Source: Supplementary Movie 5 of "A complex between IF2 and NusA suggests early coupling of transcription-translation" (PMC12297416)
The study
The authors track single molecules of translation initiation factors and of the initiator tRNA (fMet-tRNAfMet) inside growing Escherichia coli, to measure how they move and interact during the start of protein synthesis.

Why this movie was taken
It is example tracking data for the initiator tRNA. The tRNA was labelled with the dye Cy5 in vitro and electroporated into wild-type E. coli, which then grew into mini-colonies on an agarose pad at 37 °C. Left: Cy5 fluorescence (642 nm laser, 1.5 ms pulse per 5 ms camera exposure). Middle: phase contrast image used to find the cells. Right: fluorescence with cell outlines (yellow) and computed trajectories, coloured by a two-state model: cyan, slow diffusion; magenta, fast diffusion. Trajectories were built in a cell only once it had no more than one detected spot. 200 frames; at 5 ms per frame this would be about 1 s, but no clock or scale bar is printed.

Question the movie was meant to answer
How do single labelled initiator tRNA molecules move inside living cells, and does their diffusion change over time?

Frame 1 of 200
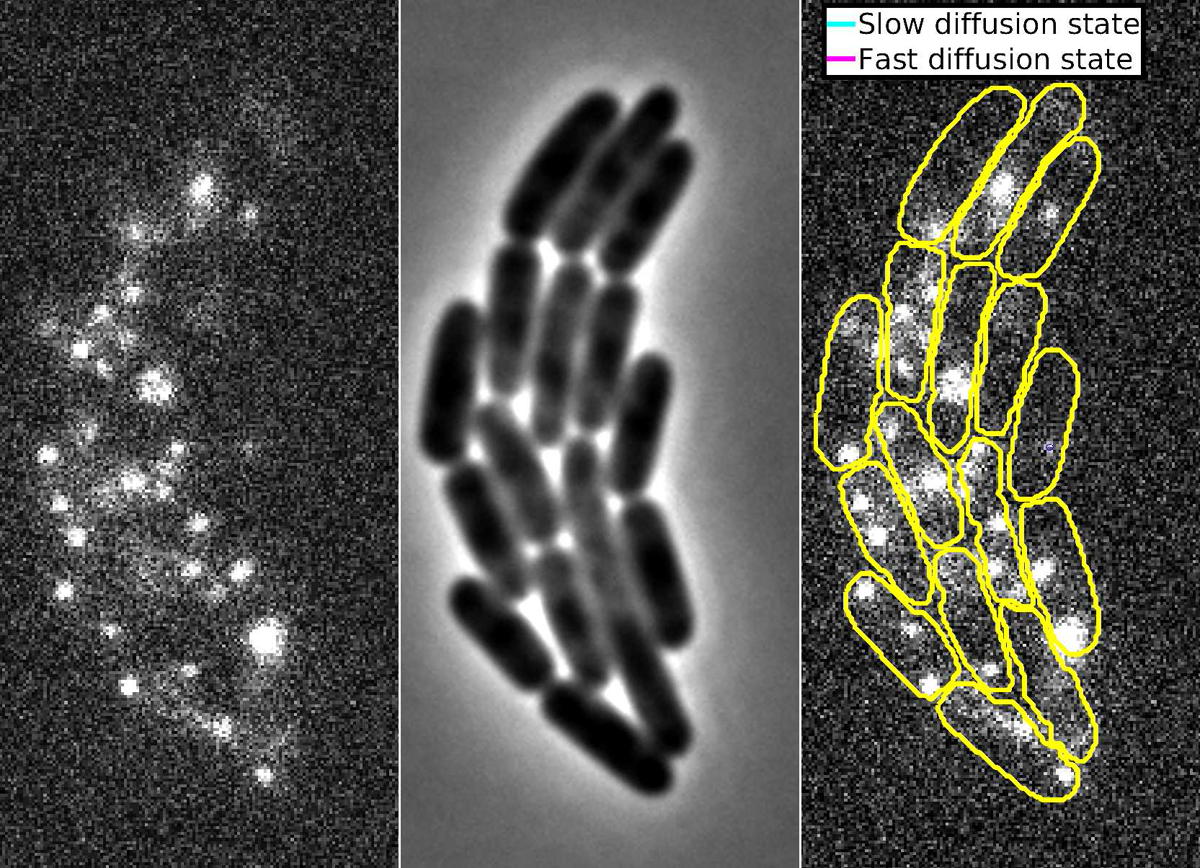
Initiator tRNA carries the first amino acid, formyl-methionine, to the ribosome. From biochemistry, IF2 helps place it on the start codon in the P site of the small subunit, with IF1 and IF3 guarding accuracy, before the large subunit joins and elongation begins. The spent tRNA then leaves, is recharged and formylated, and can be used again. Cy5 marks the tRNA itself, so the signal alone cannot tell charged from uncharged. A free tRNA, or one in a small complex, should diffuse quickly; one held on a ribosomal subunit or a translating ribosome should slow sharply. Switching between these speeds is what the experiment probes.

About sixteen rod-shaped cells pack into a mini-colony, indicating that they grew and divided after electroporation. The tRNA load is uneven: many cells hold several Cy5 spots, while a few look almost empty, as expected when few molecules are shared among daughters. Compact spots probably include slow, ribosome-bound tRNAs, and hazy patches may be fast ones smeared during the 1.5 ms pulse or lying out of focus. The largest, brightest spots probably contain several dyes. Most cells hold too many labels to track; only one sparsely labelled cell at the colony's edge bears a tiny mark, perhaps the start of a trajectory, so no diffusive state can be judged yet.

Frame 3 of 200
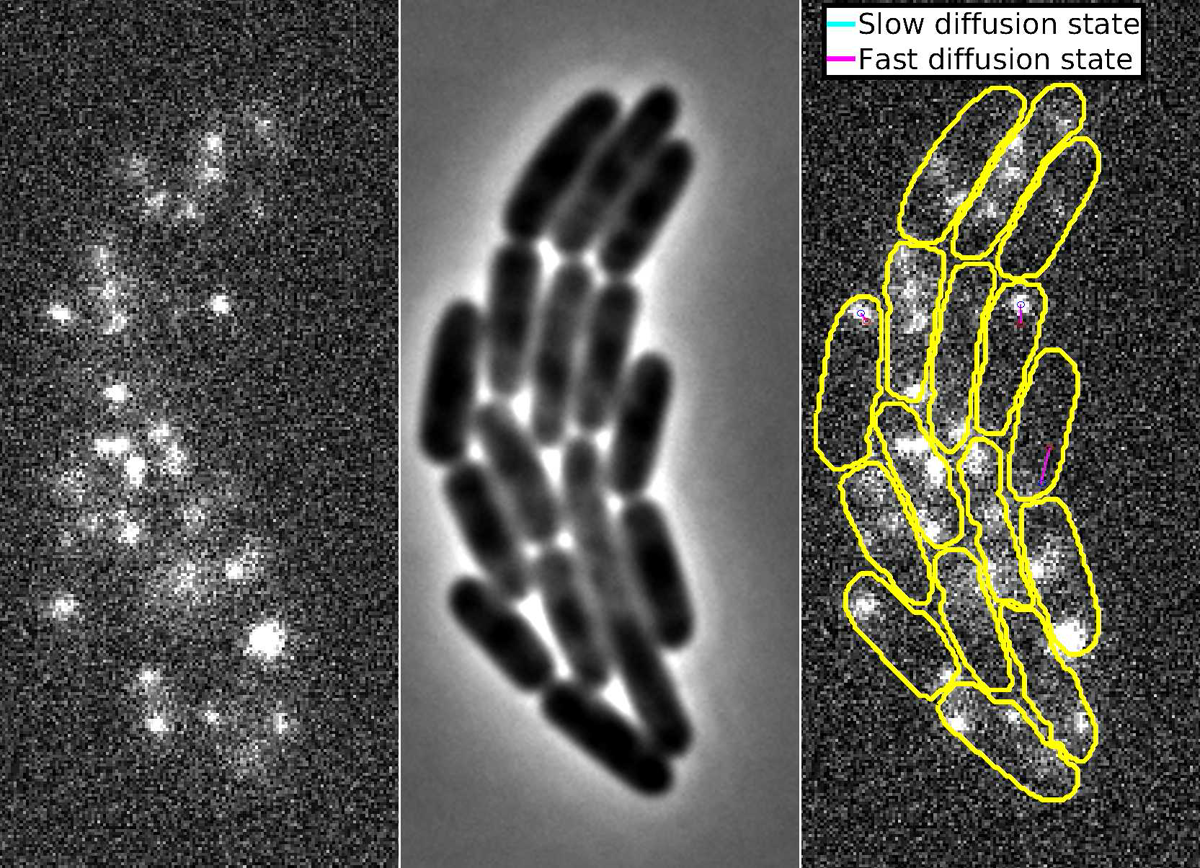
Most labelled initiator tRNAs are moving too fast to be parked on ribosomes: within about 10 ms the Cy5 spots rearrange in nearly every cell. Compactness in the first frame was therefore weak evidence of ribosome binding, since the short pulse can freeze a mobile molecule too. Two of the brightest spots have broken up, so they were probably several tRNAs briefly close together. The one at the pole of a cell near the colony's edge stays put, suggesting an immobile cluster, perhaps aggregated tRNA or dye.

Three cells now carry tracks, all assigned to the fast state. In the sparse edge cell, the tracked label runs along the long axis toward the pole, covering roughly a quarter of the cell's length, though its signal is faint. This suits tRNA that is free or in a small complex, perhaps with IF2, which recognises its formyl group (PMC11497404). The other two tracks are short, but a fast molecule can also take small steps. No switch to slow diffusion is visible yet.

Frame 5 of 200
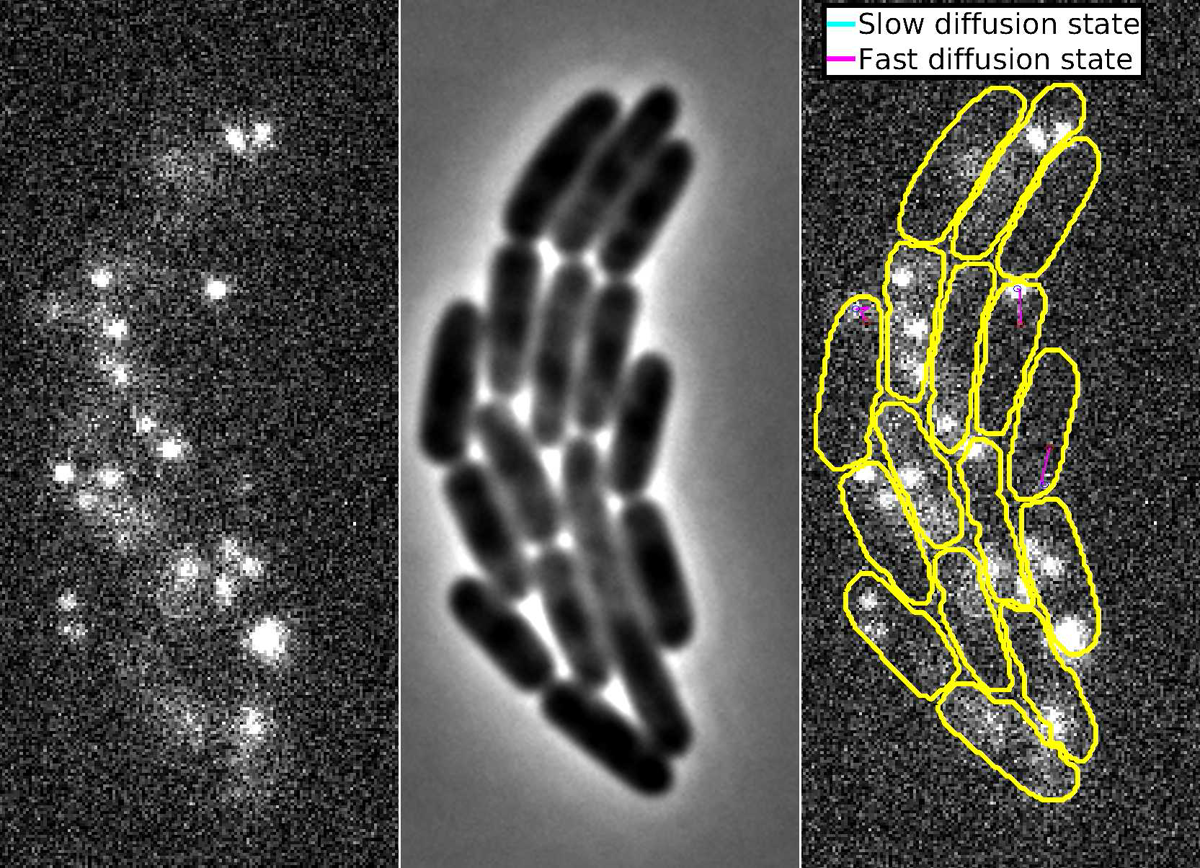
Initiator tRNA keeps exploring the cytoplasm, and how sharp its Cy5 spot looks is a poor guide to whether it is on a ribosome. At the pole of the left-edge cell, a compact spot has blurred to haze while its track doubles back within a small area, as expected for random diffusion near a confining wall; drift out of focus could add to the blur. In an interior cell, the tracked molecule stays sharp yet edges to the pole, and it too is assigned to the fast state. Its modest steps might include brief ribosomal contacts, but a few positions cannot show that.

In the lower-left cell, one spot is now two, so it probably held overlapping tRNAs. The bright polar cluster has not moved, supporting aggregation. The sparse cell's track has not clearly grown and shows no convincing spot, so I relied on it too heavily earlier: the dye may have blinked, bleached or left focus, or been noise.

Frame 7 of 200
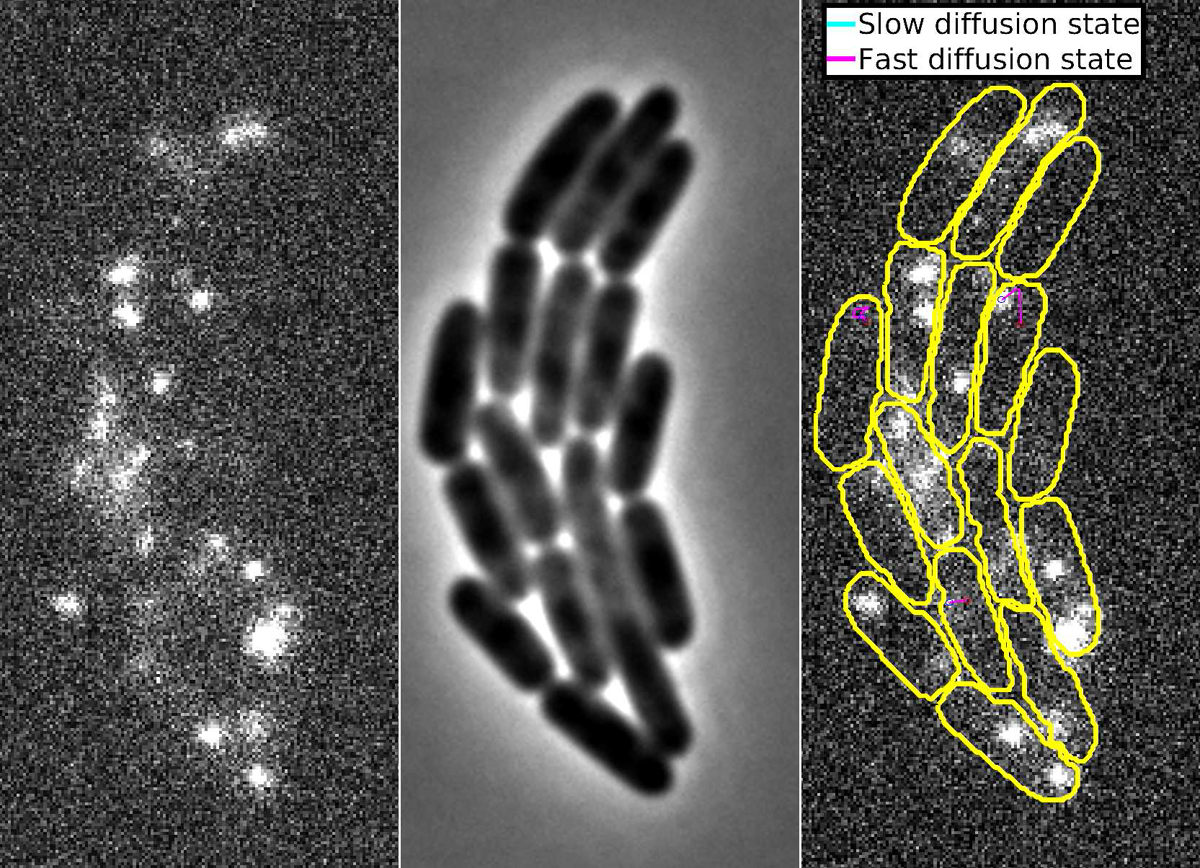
Initiator tRNA is still mostly in rapid search, though a few molecules hint at slower motion. In the bottom cell, diffuse Cy5 signal has become two compact spots that shift only modestly between successive exposures, and near the middle of the cell with the polar cluster a spot keeps nearly the same place. These could be tRNAs held on ribosomes, but so could mobile ones that came into focus or traded places, and neither cell is sparse enough to track. The polar cluster remains fixed, again favouring aggregation.

The interior cell's tracked tRNA turns across the pole in small steps, consistent with confined wandering rather than binding. A new short track in a lower-middle cell is also scored fast, and no slow state has been assigned.

The sparse cell's label was probably real after all: a faint spot sat near its pole, then jumped to the cell edge before the track ended, although that last position may belong to a neighbouring cell's tRNA.

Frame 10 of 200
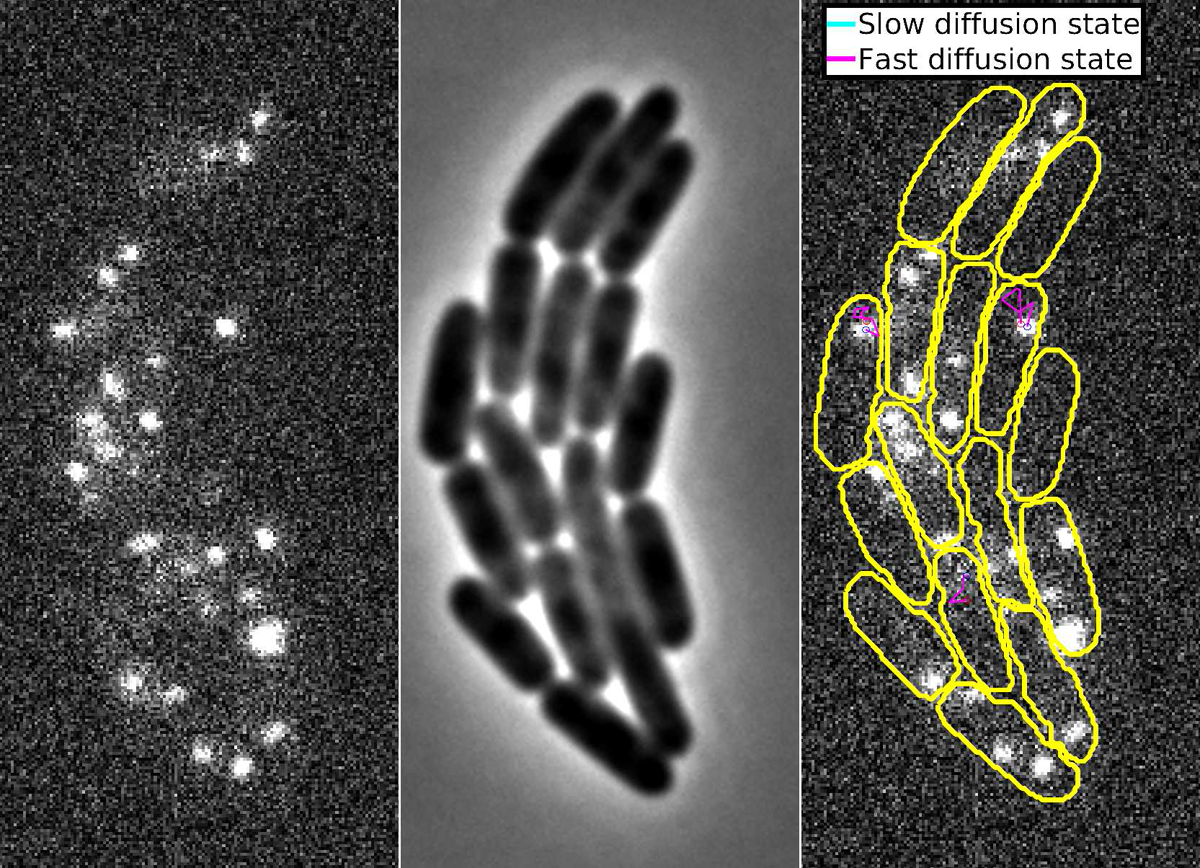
Over these roughly 15 ms, initiator tRNA stays in rapid search, and last note's slow candidates look weaker. In the cell with the polar cluster, the mid-cell spot holds for one more exposure, blurs to haze, then a sharp spot appears nearer the other pole. The bottom cell's polar spot disperses at once, while its companion lingers for two more exposures and then shifts by over half a cell width. A brief ribosomal contact could give such a pause, but so could chance small steps or exchange with another tRNA.

The two tracked tRNAs, in the left-edge and interior cells, still wander near their poles in the fast state. The left-edge molecule dims, then sharpens again, so its haze was not bleaching. In the lower-left cell, signal leaves one end and reappears at the other, as a freely diffusing tRNA could, though a second label was already present there. The polar cluster alone remains fixed.

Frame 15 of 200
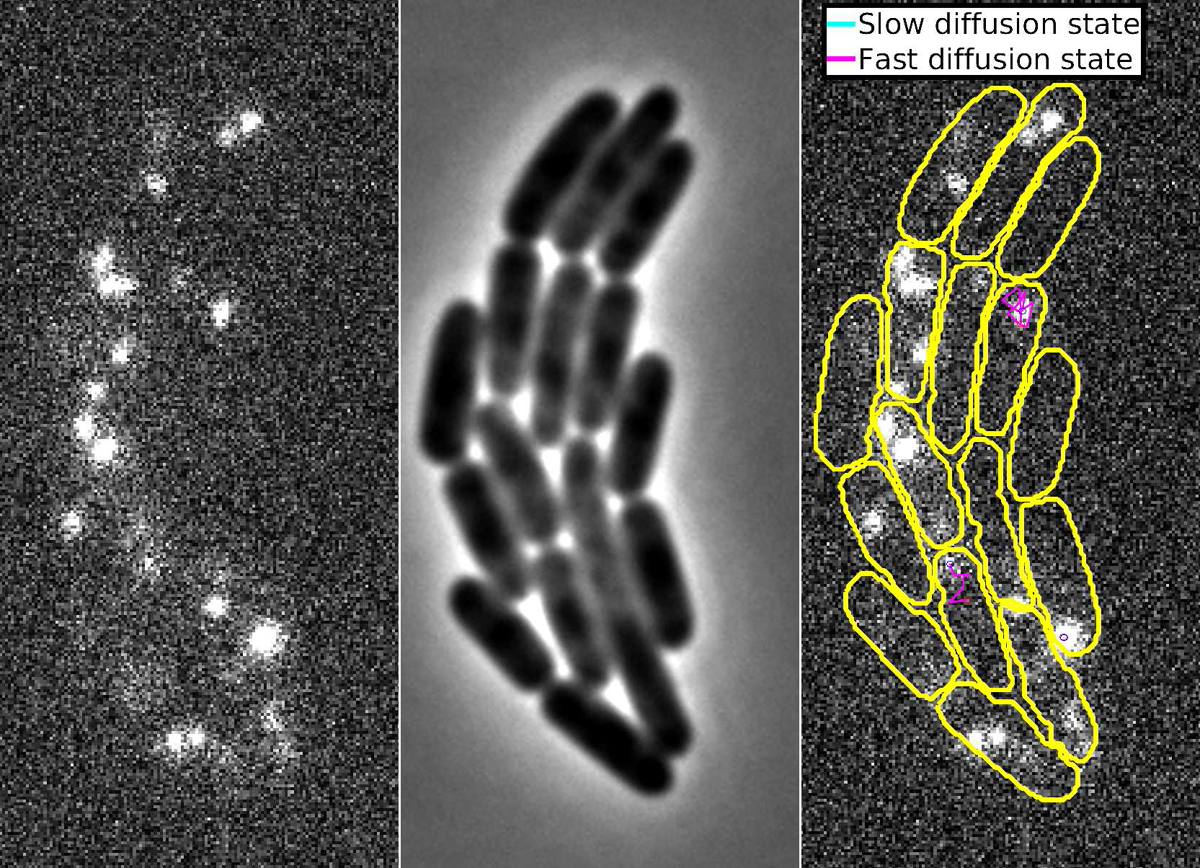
Initiator tRNA shows its first persistent candidates for slowed motion over these 25 ms, though no track has been scored slow. In the cell just below the left-edge cell, a compact Cy5 label takes small steps for several exposures, then drifts toward mid-cell in slightly larger ones. Another stays compact for five exposures in the outer cell at the top of the colony. Brief ribosome association could explain both, but both are untracked and chance small steps remain possible.

The interior cell's tRNA keeps revisiting the same polar region. Its track is still scored fast, so confinement at the cell end or repeated brief contacts seem likelier than stable binding.

The left-edge molecule wandered locally, blurred and then vanished along with its track; it probably bleached or left focus. Other labels have faded from the polar cluster's cell, and a detection marker now sits on the cluster itself. If tracked, this probable aggregate could pass for slow, ribosome-bound tRNA.

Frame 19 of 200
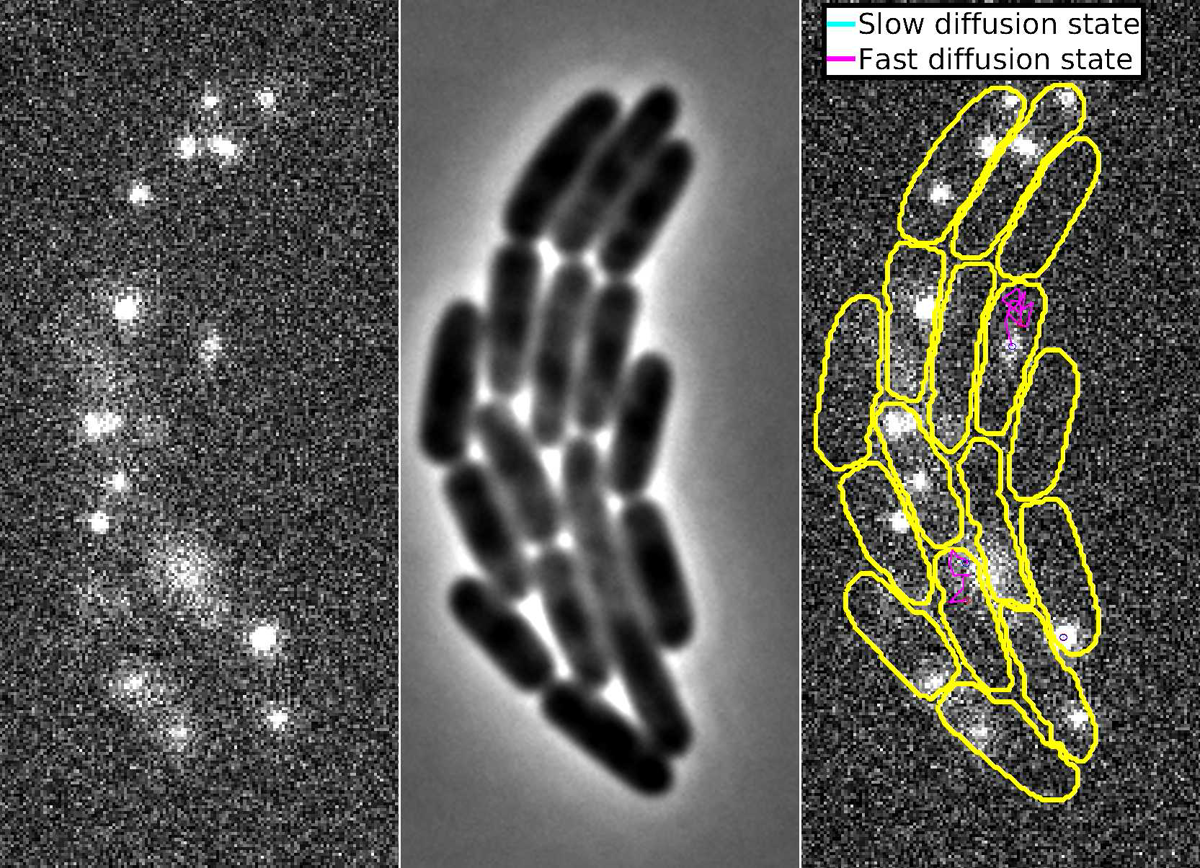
Initiator tRNA is still searching rapidly, and the interior cell now argues against stable binding at its pole. After repeatedly visiting the same region, its tracked label left along the long axis toward mid-cell over the last two exposures, looking fainter and elongated. It remains scored fast, as expected for free tRNA or tRNA in a small complex, though brief ribosome contacts earlier cannot be excluded.

The slowed candidate below the left-edge cell holds up partly: its Cy5 spot stays compact, alternating small steps with ones of about a third of the cell width. The top outer cell's candidate weakens, as its spot fades and several labels then appear along that cell, making identities uncertain.

In the long interior cell, a compact label smears, moves toward mid-cell and becomes haze, probably faster or out-of-focus tRNA. This haze now obscures the neighbouring lower-middle cell's tracked label. The polar cluster stays fixed and has kept its detection marker in every exposure, so it is now being tracked, but it moves so little on so bright a spot that its assigned state cannot be read yet. Every readable track is scored fast.

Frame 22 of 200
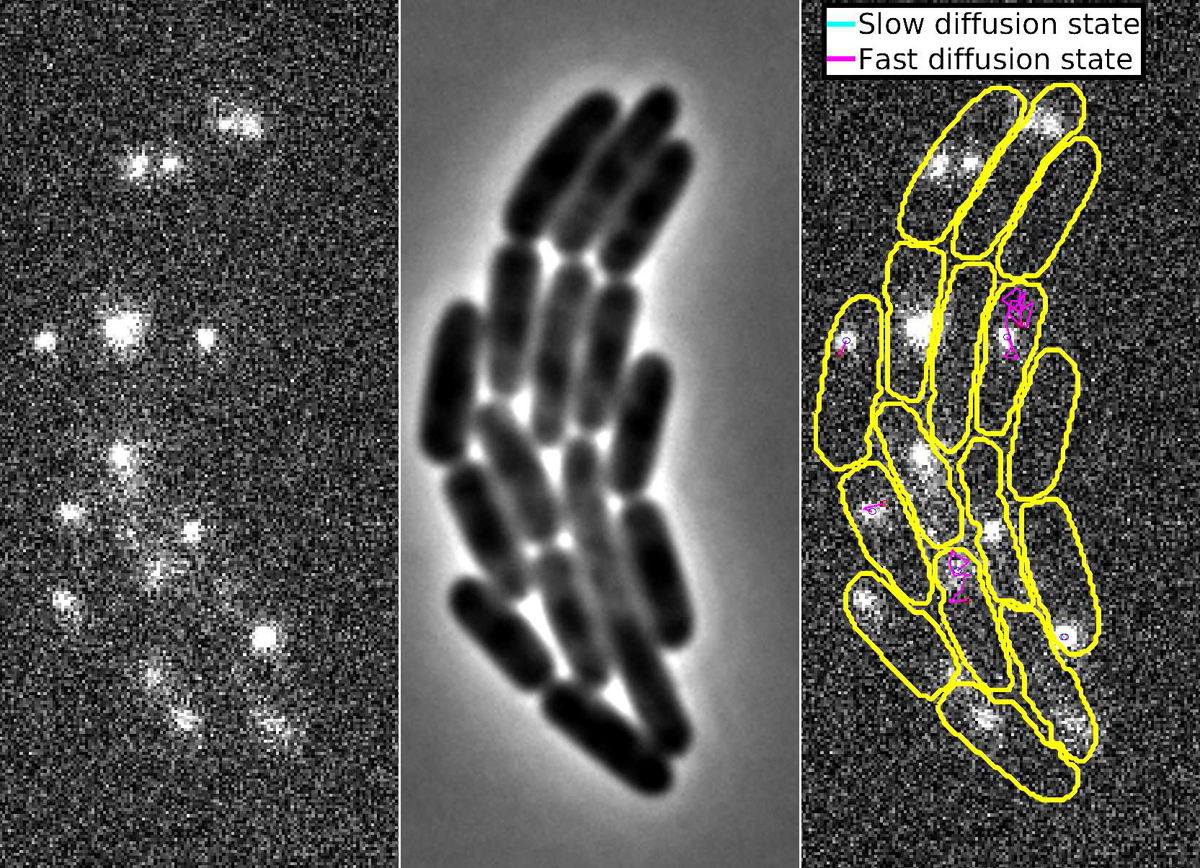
One labelled object in the colony is now scored slow: the polar cluster, tracked since shortly before the last note, carries a tiny slow track that stays inside its own spot. That is what a ribosome-bound tRNA would be given, but its extra brightness means several dyes, so an aggregate or stuck dye would be scored the same way.

All other tracked tRNAs are scored fast, and the best moving candidate for slowing has lost ground over these roughly 15 ms. In the cell below the left-edge cell, the label crosses toward the outer wall in two steps of nearly half a cell width, then barely moves. Now tracked, it is assigned to the fast state, so its earlier compact pauses were probably chance small steps or very brief ribosome contacts.

The interior cell's tRNA is sharp again and lingers near mid-cell, confirming that it escaped the pole. In the left-edge cell a label reappears and starts a new fast track. If this is the earlier molecule, it blinked or left focus rather than bleaching, as I had thought likely; another tRNA is equally possible. The long interior cell's haze likewise gives way to compact signal.

The lower-left cell's label stays compact near one pole for three exposures, an untracked and weak candidate for slowing.

